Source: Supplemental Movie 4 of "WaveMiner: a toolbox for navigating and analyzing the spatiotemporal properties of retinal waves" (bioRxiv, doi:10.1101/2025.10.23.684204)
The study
The authors built software to detect, separate and measure spontaneous retinal waves in developing mouse retina, from microelectrode-array or calcium-imaging recordings.

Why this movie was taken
It tests the calcium-imaging version of the software on a previously published recording of an embryonic mouse retina. Top ("raw data"): the recording, a map of calcium activity over the retina. No colour scale is given. Middle ("wave data"): output of the detection algorithm, which groups active voxels connected in space and time; each colour is a different wave ID. Detection parameters were set conservatively to match the original study. Bottom: activity summed over the retina against time (the legend says total spikes, although the data are calcium signals); a vertical line moves along it, from about 330 to 1,610 on an unlabelled axis running to about 7,000. Exact age, calcium indicator, orientation, frame interval and scale are not stated, and there is no clock or scale bar.

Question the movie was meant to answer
Where and when does activity occur across the retina, and how do the events marked by the algorithm compare with the raw recording and the summed trace?

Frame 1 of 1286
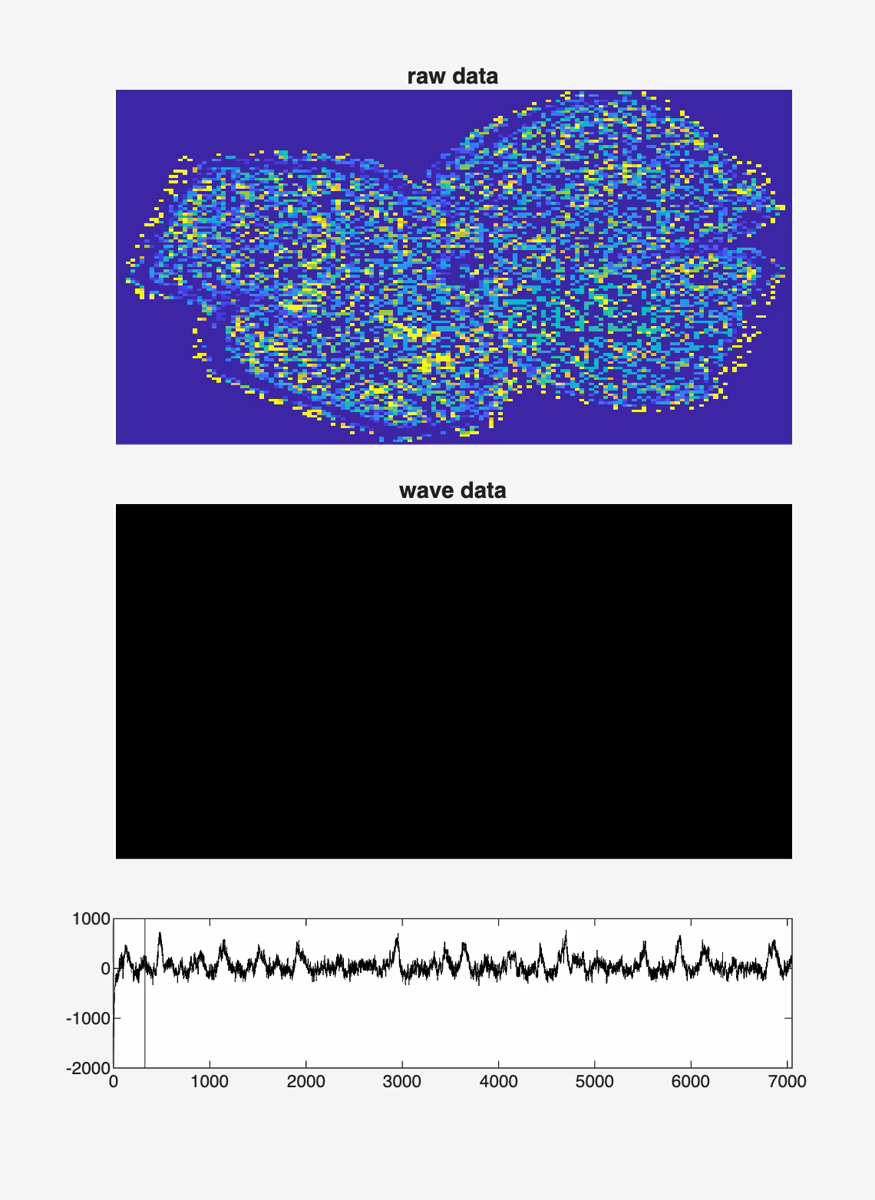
This is an embryonic mouse retina, apparently flat-mounted, with notches between its lobes that are probably relieving cuts. At this age, well before vision, the output neurons, the retinal ganglion cells, are already present and extending axons toward the brain. Neighbouring cells depolarise one another, voltage-gated channels admit calcium, and the excitation probably spreads as a wave until it fails or meets recently active, refractory tissue. In other embryonic mouse recordings, blocking either gap junctions or nicotinic acetylcholine receptors nearly abolishes these waves, so the early coupling seems to need both (PMC9988258). Such activity is thought to help shape developing visual circuits. Nothing here identifies the cells or the coupling; the movie asks where and when neighbouring cells become active together.

At present the retina is mostly between large events. Elevated calcium signal is scattered across all lobes as isolated pixels, which probably mixes measurement noise with unsynchronised activity. The summed trace is modestly above baseline, at roughly 150 on its axis, although no wave is marked, so it probably registers this scattered signal too; a much sharper peak lies ahead near 480. A few denser clusters, clearest in the lower lobe, could be small local groups of coactive cells, but the conservative algorithm marks no wave. The bright outer rim follows the tissue edge and may be a normalisation or motion effect rather than firing.

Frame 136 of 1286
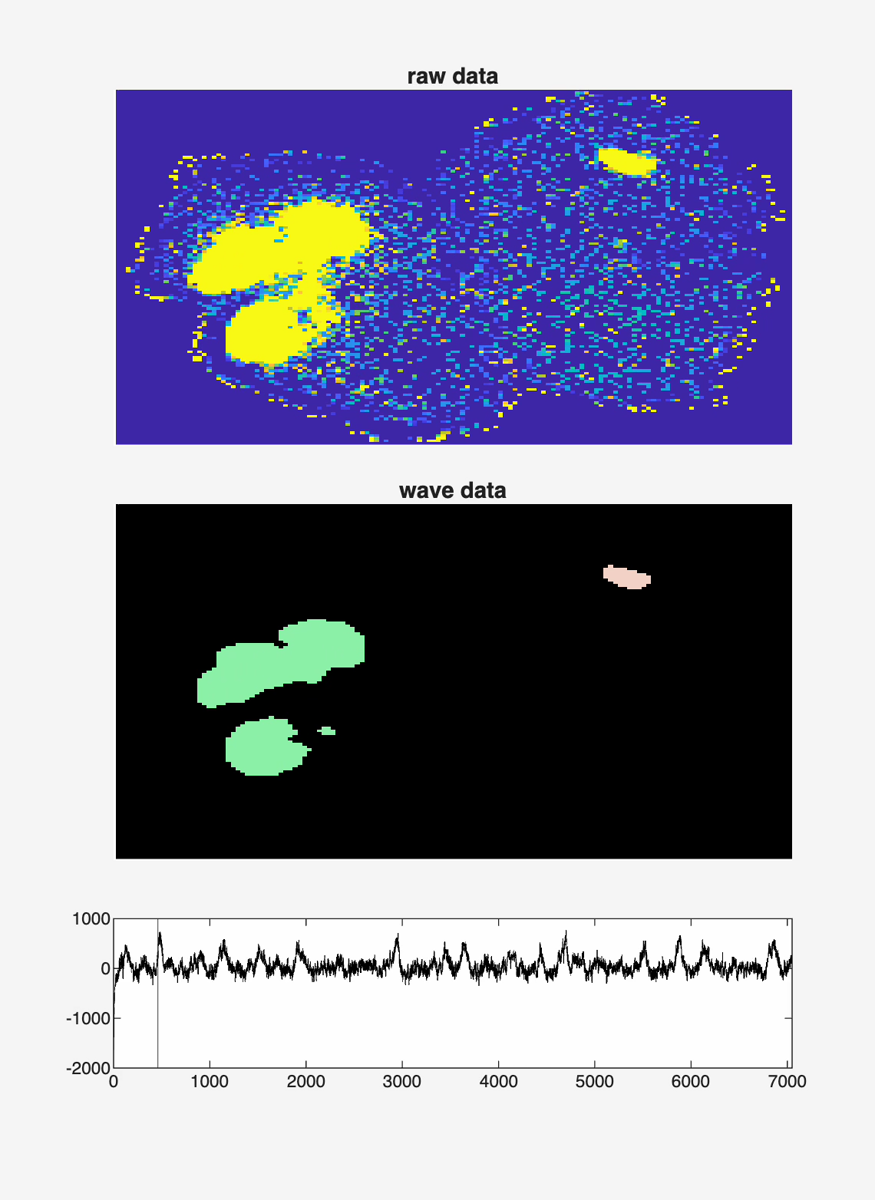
The retina has gone from a small local event to a large propagating wave. Early on, a compact group of cells in the upper right lobe became active together, then faded with little spread, barely lifting the summed trace. After a quiet spell, a patch beside the notch between the two left lobes lit up and recruited cells outward into both. Calcium has already dropped across part of the starting zone, so the excitation is now two advancing regions. Cells behind a front are probably clearing calcium and may be refractory, which would help drive activity outward.

The algorithm gives both regions one wave ID because they are connected through their shared origin in time. It omits much of the patchy signal still bridging them. A separate small group, nearer the rim of the upper right lobe than the first event, has its own ID and probably started independently. The trace is climbing its peak near 480, mostly from the large wave. The lower-lobe clusters noted earlier faded without becoming a marked wave.

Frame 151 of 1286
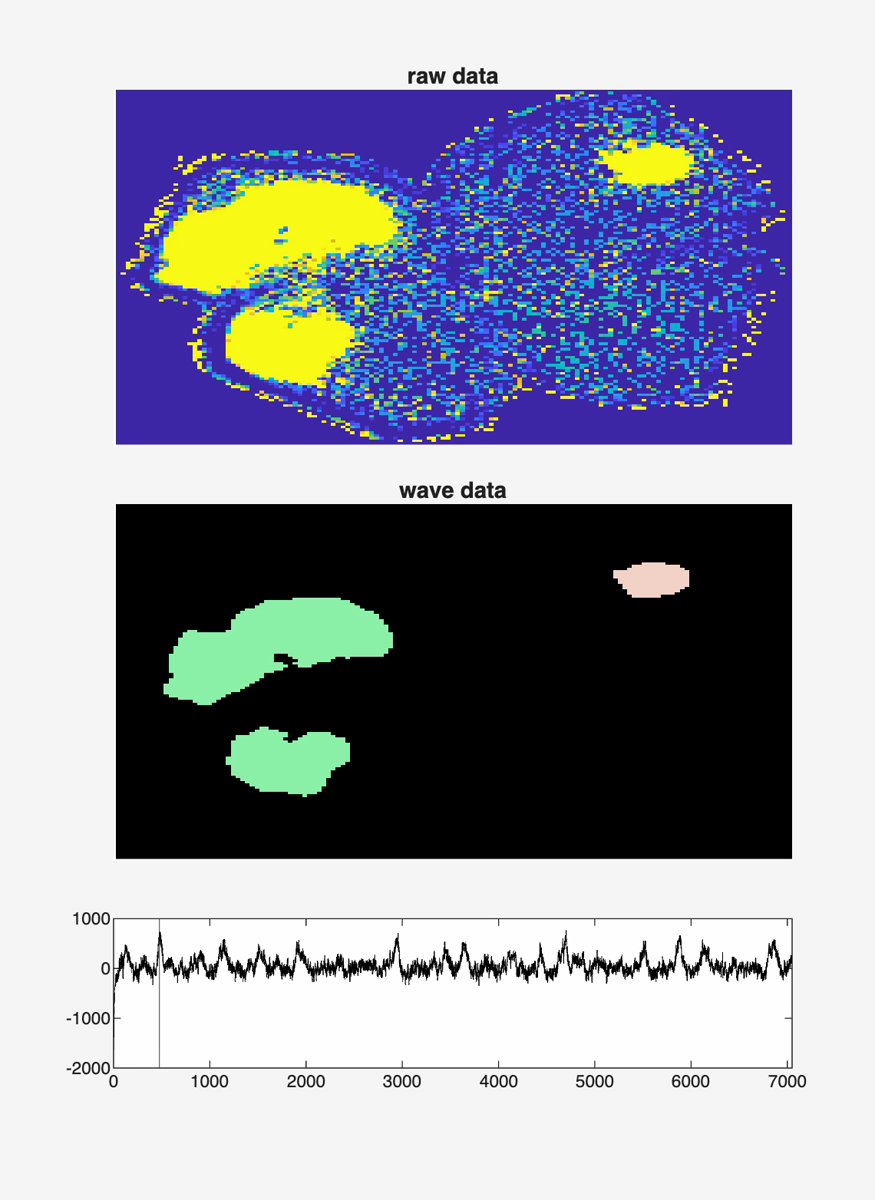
The large wave is still recruiting cells faster than it releases them, carrying the summed trace to its peak near 480. In the upper left lobe, calcium rises in new cells toward the rim and toward central retina. Along the notch, cells that fired earlier are losing signal, and a gap has just opened inside the active zone, consistent with recovery behind the front. In the lower left lobe, the wave has stalled on its peripheral side but advances toward the centre and the lower margin, taking in the small detached island. Local differences in excitability or refractoriness could explain this uneven spread.

The small upper right event has become a second travelling wave: cells ahead switch on along the lobe while its trailing edge moves more slowly. Its separation still favours an independent origin.

The low-signal band inside the left rim could be tissue movement or background correction, so it need not mean silenced cells.

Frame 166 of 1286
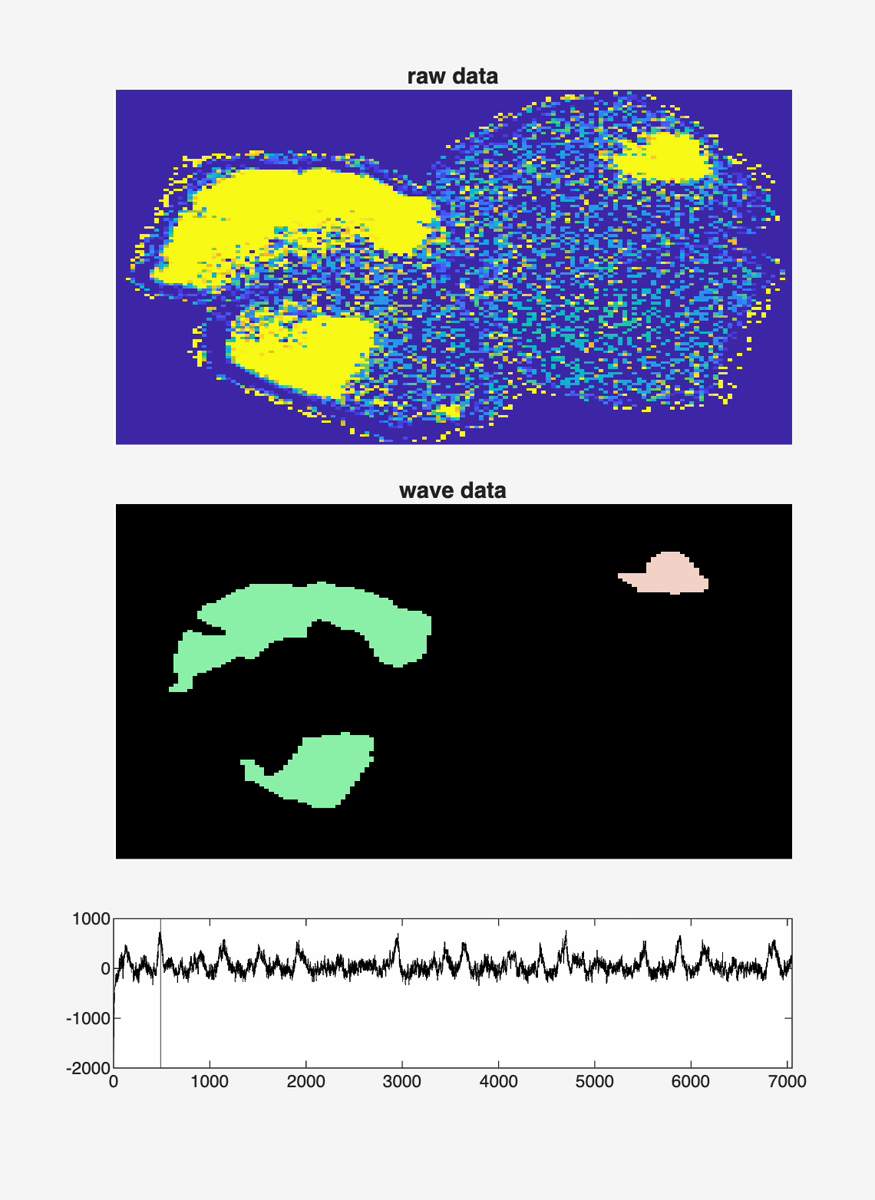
The large wave is changing from a spreading patch into travelling bands, because cells in its older core now recover while cells at its edges are still being recruited. In the upper left lobe, the small gap has opened into a broad bay facing the notch, leaving an active arch. Its central end keeps advancing into quiet retina, while its outer end thins near the rim, where few excitable neighbours may remain. In the lower left lobe, cells nearest the notch and periphery lose calcium as the front moves centrally and toward the lower margin. Recovery behind both fronts fits refractoriness, though calcium decay alone cannot prove it.

The upper right wave also drifts toward the rim and farther along its lobe, leaving a patchy tail. A small persistent cluster has appeared near the lower margin, well ahead of the large wave, suggesting separate initiation; the algorithm has not marked it.

Recruitment and recovery now roughly balance, with the summed trace around its peak. The marked bands omit some still-active raw signal, so they understate the active area.

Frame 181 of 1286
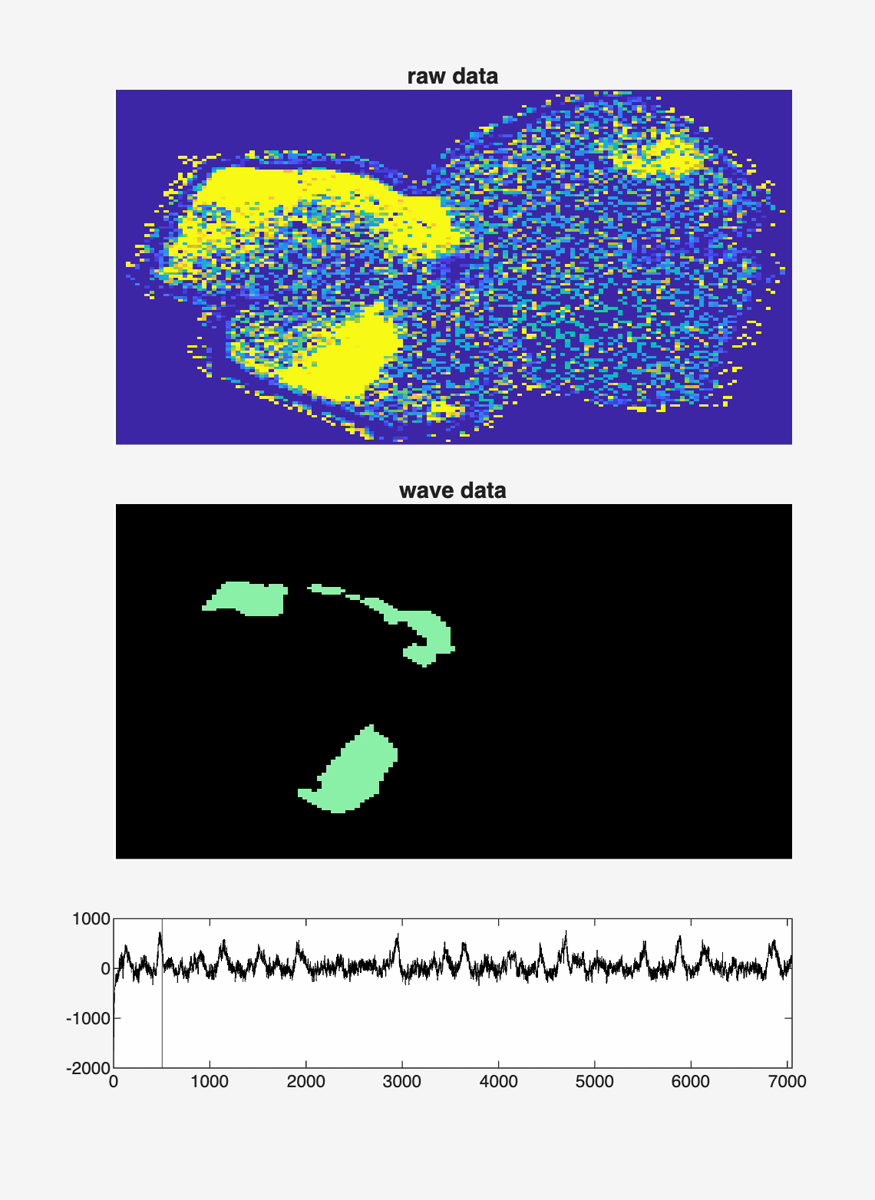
Recovery now outpaces recruitment, so the large wave is shrinking and the summed trace is falling from its peak. In the upper left lobe, cells along the outer arm and then the middle of the arch lose calcium, leaving a band near the rim that the algorithm splits in two. Only the central end still recruits new cells, and a hollow opens just behind its leading edge. In the lower left lobe, the front also creeps centrally while cells at its rear drop out faster, narrowing the active band. Recruitment now persists mainly toward quiet central retina, as expected if excitation advances into rested tissue and leaves refractory cells behind.

The upper right wave has ended: its marked area dwindled and vanished without travelling much farther, while a patchy raw signal lingers, probably slow calcium clearance. It may have recruited too few neighbours to sustain itself. The lower-margin cluster persists but neither spreads nor earns a wave ID.

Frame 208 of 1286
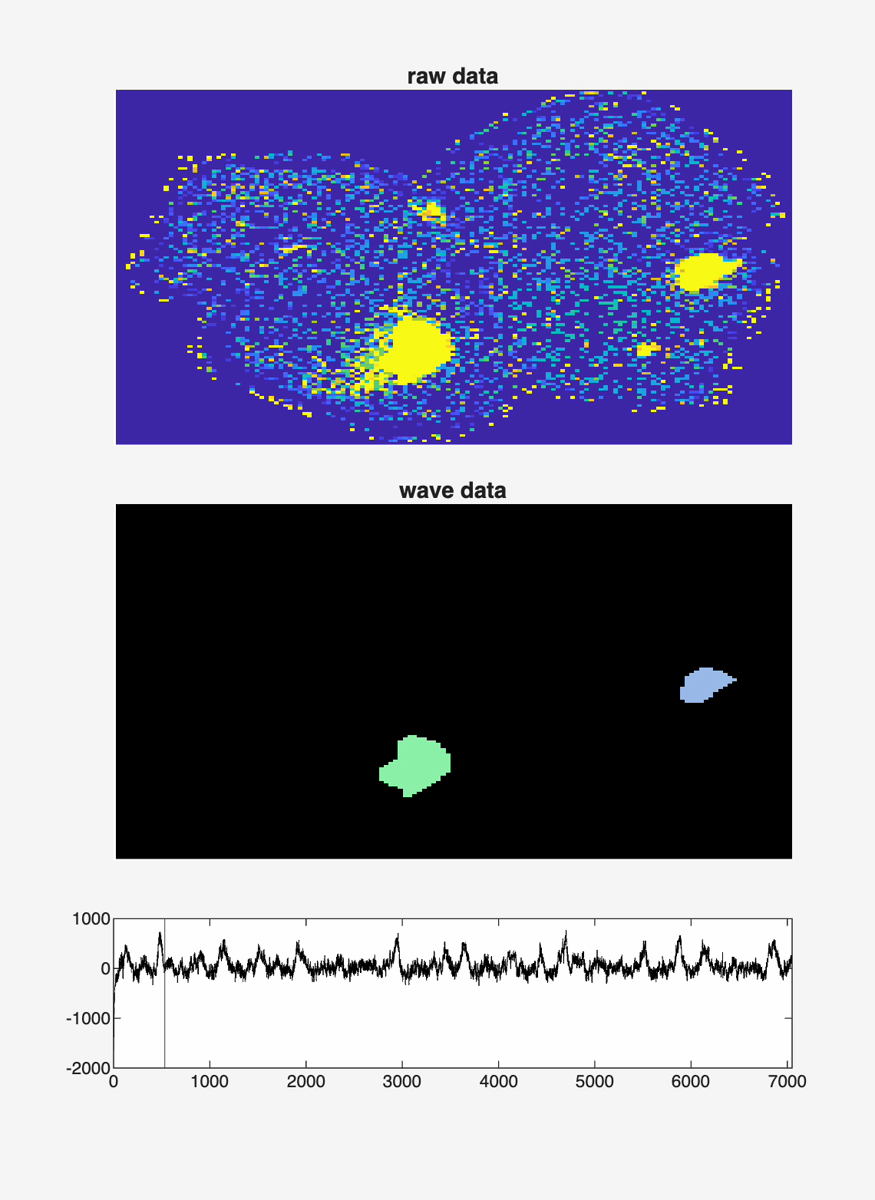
The large wave has lost its upper arm and survives as one compact front in the lower left lobe. In the upper left lobe, cells near the rim recover first, the active band hollowing and then vanishing. The central end, still recruiting earlier, now dwindles beside the notch with the upper right lobe, leaving only faint calcium signal. The notch probably deprived it of enough excitable neighbours, although refractory tissue could also have stopped it. The lower front keeps recruiting toward central retina while its tail near the lower margin recovers, so activity travels rather than spreads.

A new group beside the notch between the two right lobes, on its lower side, became active far from this front and is enlarging, mainly rimward. Its isolation and separate ID suggest independent initiation. A smaller cluster farther down the lower right lobe is just visible and unmarked.

The lingering upper right signal and the lower-margin cluster have both faded. The summed trace is near baseline despite two active waves: it mainly registers how much retina is active, and hides local propagation.

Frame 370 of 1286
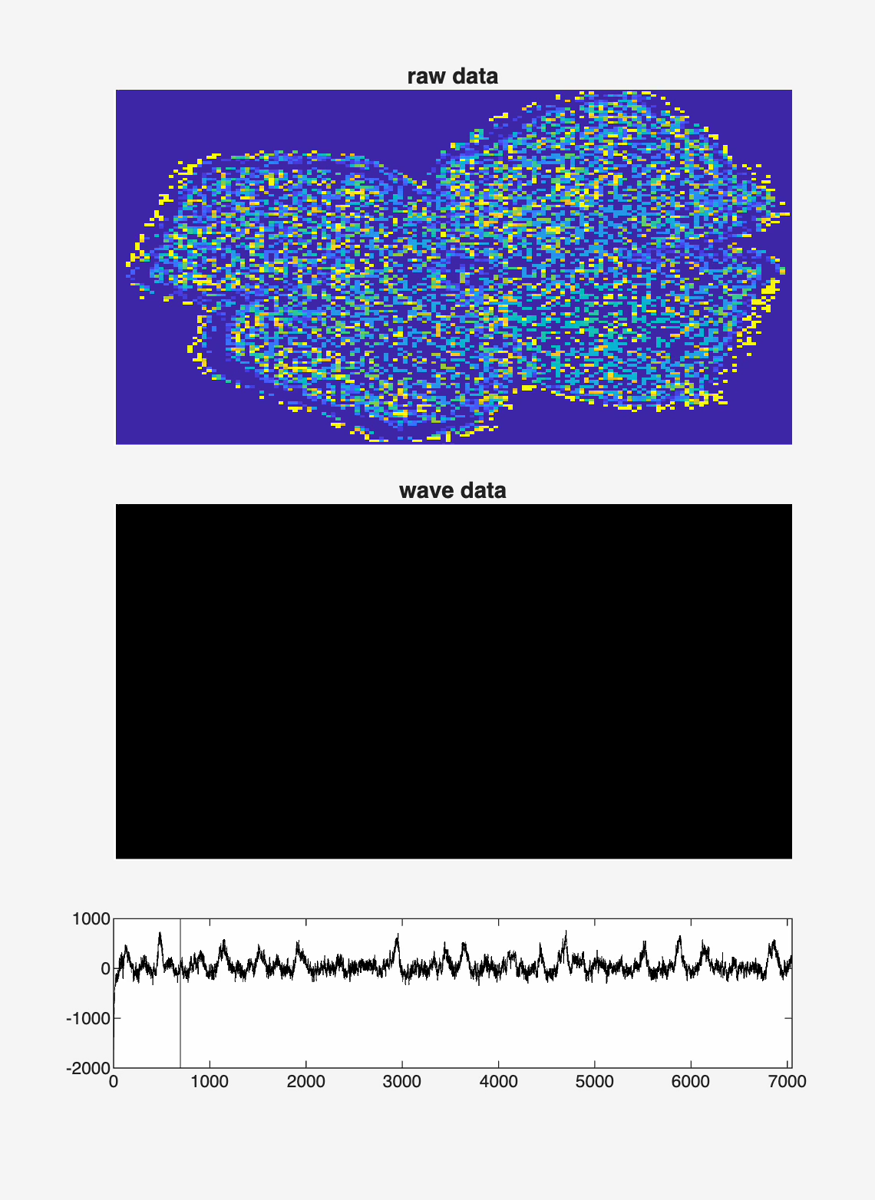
The retina has passed through a series of local waves into a quiet interval, with no marked wave and the summed trace near baseline. The lower left front kept recruiting cells toward central retina and stretched into a crescent, then broke up, leaving a marked remnant near the lower margin and an unmarked cluster centrally. It never visibly entered the right lobes, so too few excitable neighbours or recent refractoriness may have stopped it there.

The group beside the right notch faded. A new one then lit up across that notch, in the upper right lobe and farther from the rim, under its own ID. It grew and shifted toward the rim before fading, so excitation travelled outward into rested cells. A small group in the upper left lobe fired next, followed by another in the lower right lobe. Each was briefly marked and faded almost in place, probably from failed recruitment. A small central cluster after them went unmarked.

Scattered signal now covers every lobe, but similar retina-wide speckle has come and gone, and the low band inside the rim recurs with it. Movement or background correction explains this better than synchronous firing or silenced cells.

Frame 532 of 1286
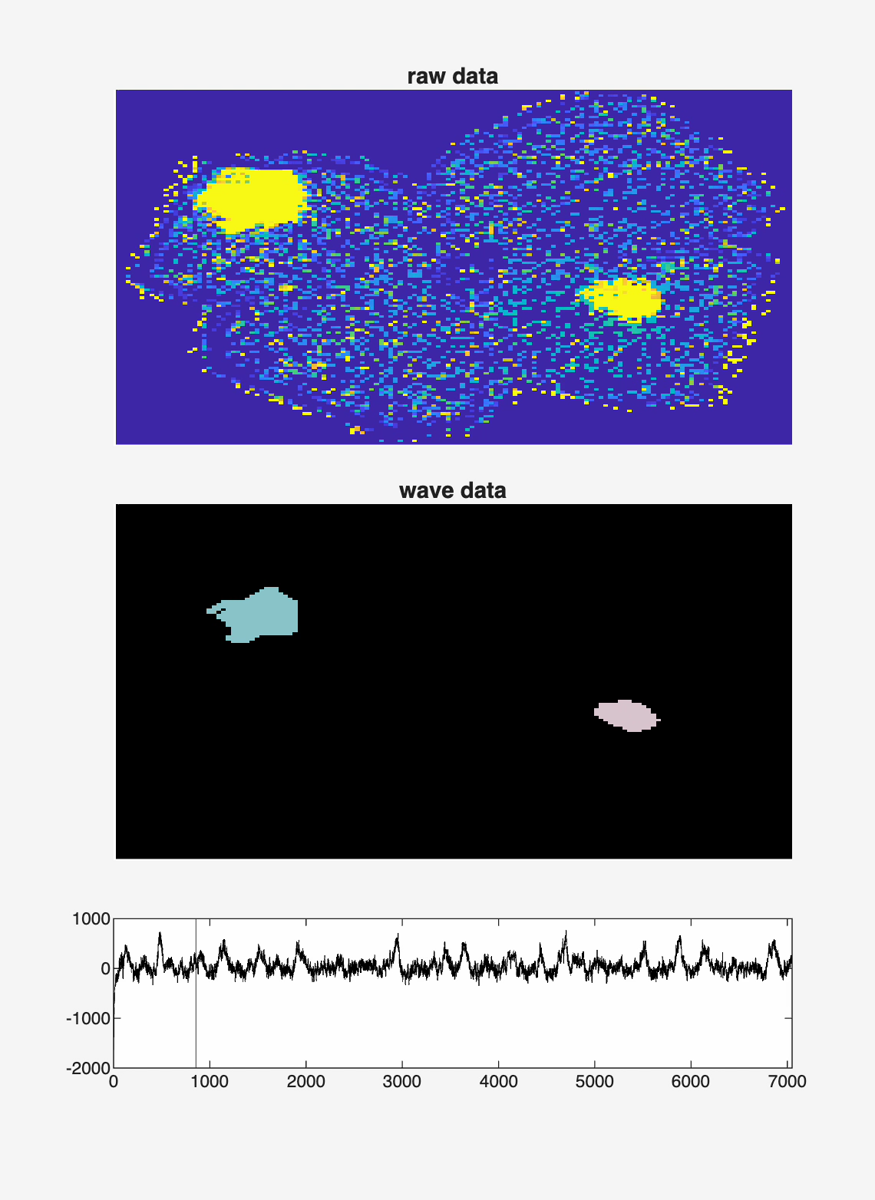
Several parts of the retina have recovered enough to fire again, and local waves now overlap in time without merging. After brief unmarked clusters and a very quiet spell, groups of cells became active in the upper right lobe, beside the notch between the two right lobes, and near the left notch where the large wave began. The last was only partly marked and faded, probably because it recruited too few neighbours. The upper right group also faded.

The group at the right notch persisted: cells farther into central retina switched on as those nearer the notch recovered, so its activity travelled inward under what appears to be one ID.

A broad new wave now fills part of the outer upper left lobe, perhaps from a small cluster just seen there. The large wave's outer arm crossed this region earlier, so any refractoriness there was temporary. The marked areas still trim active edges, and the summed trace rises only modestly because both waves are local.

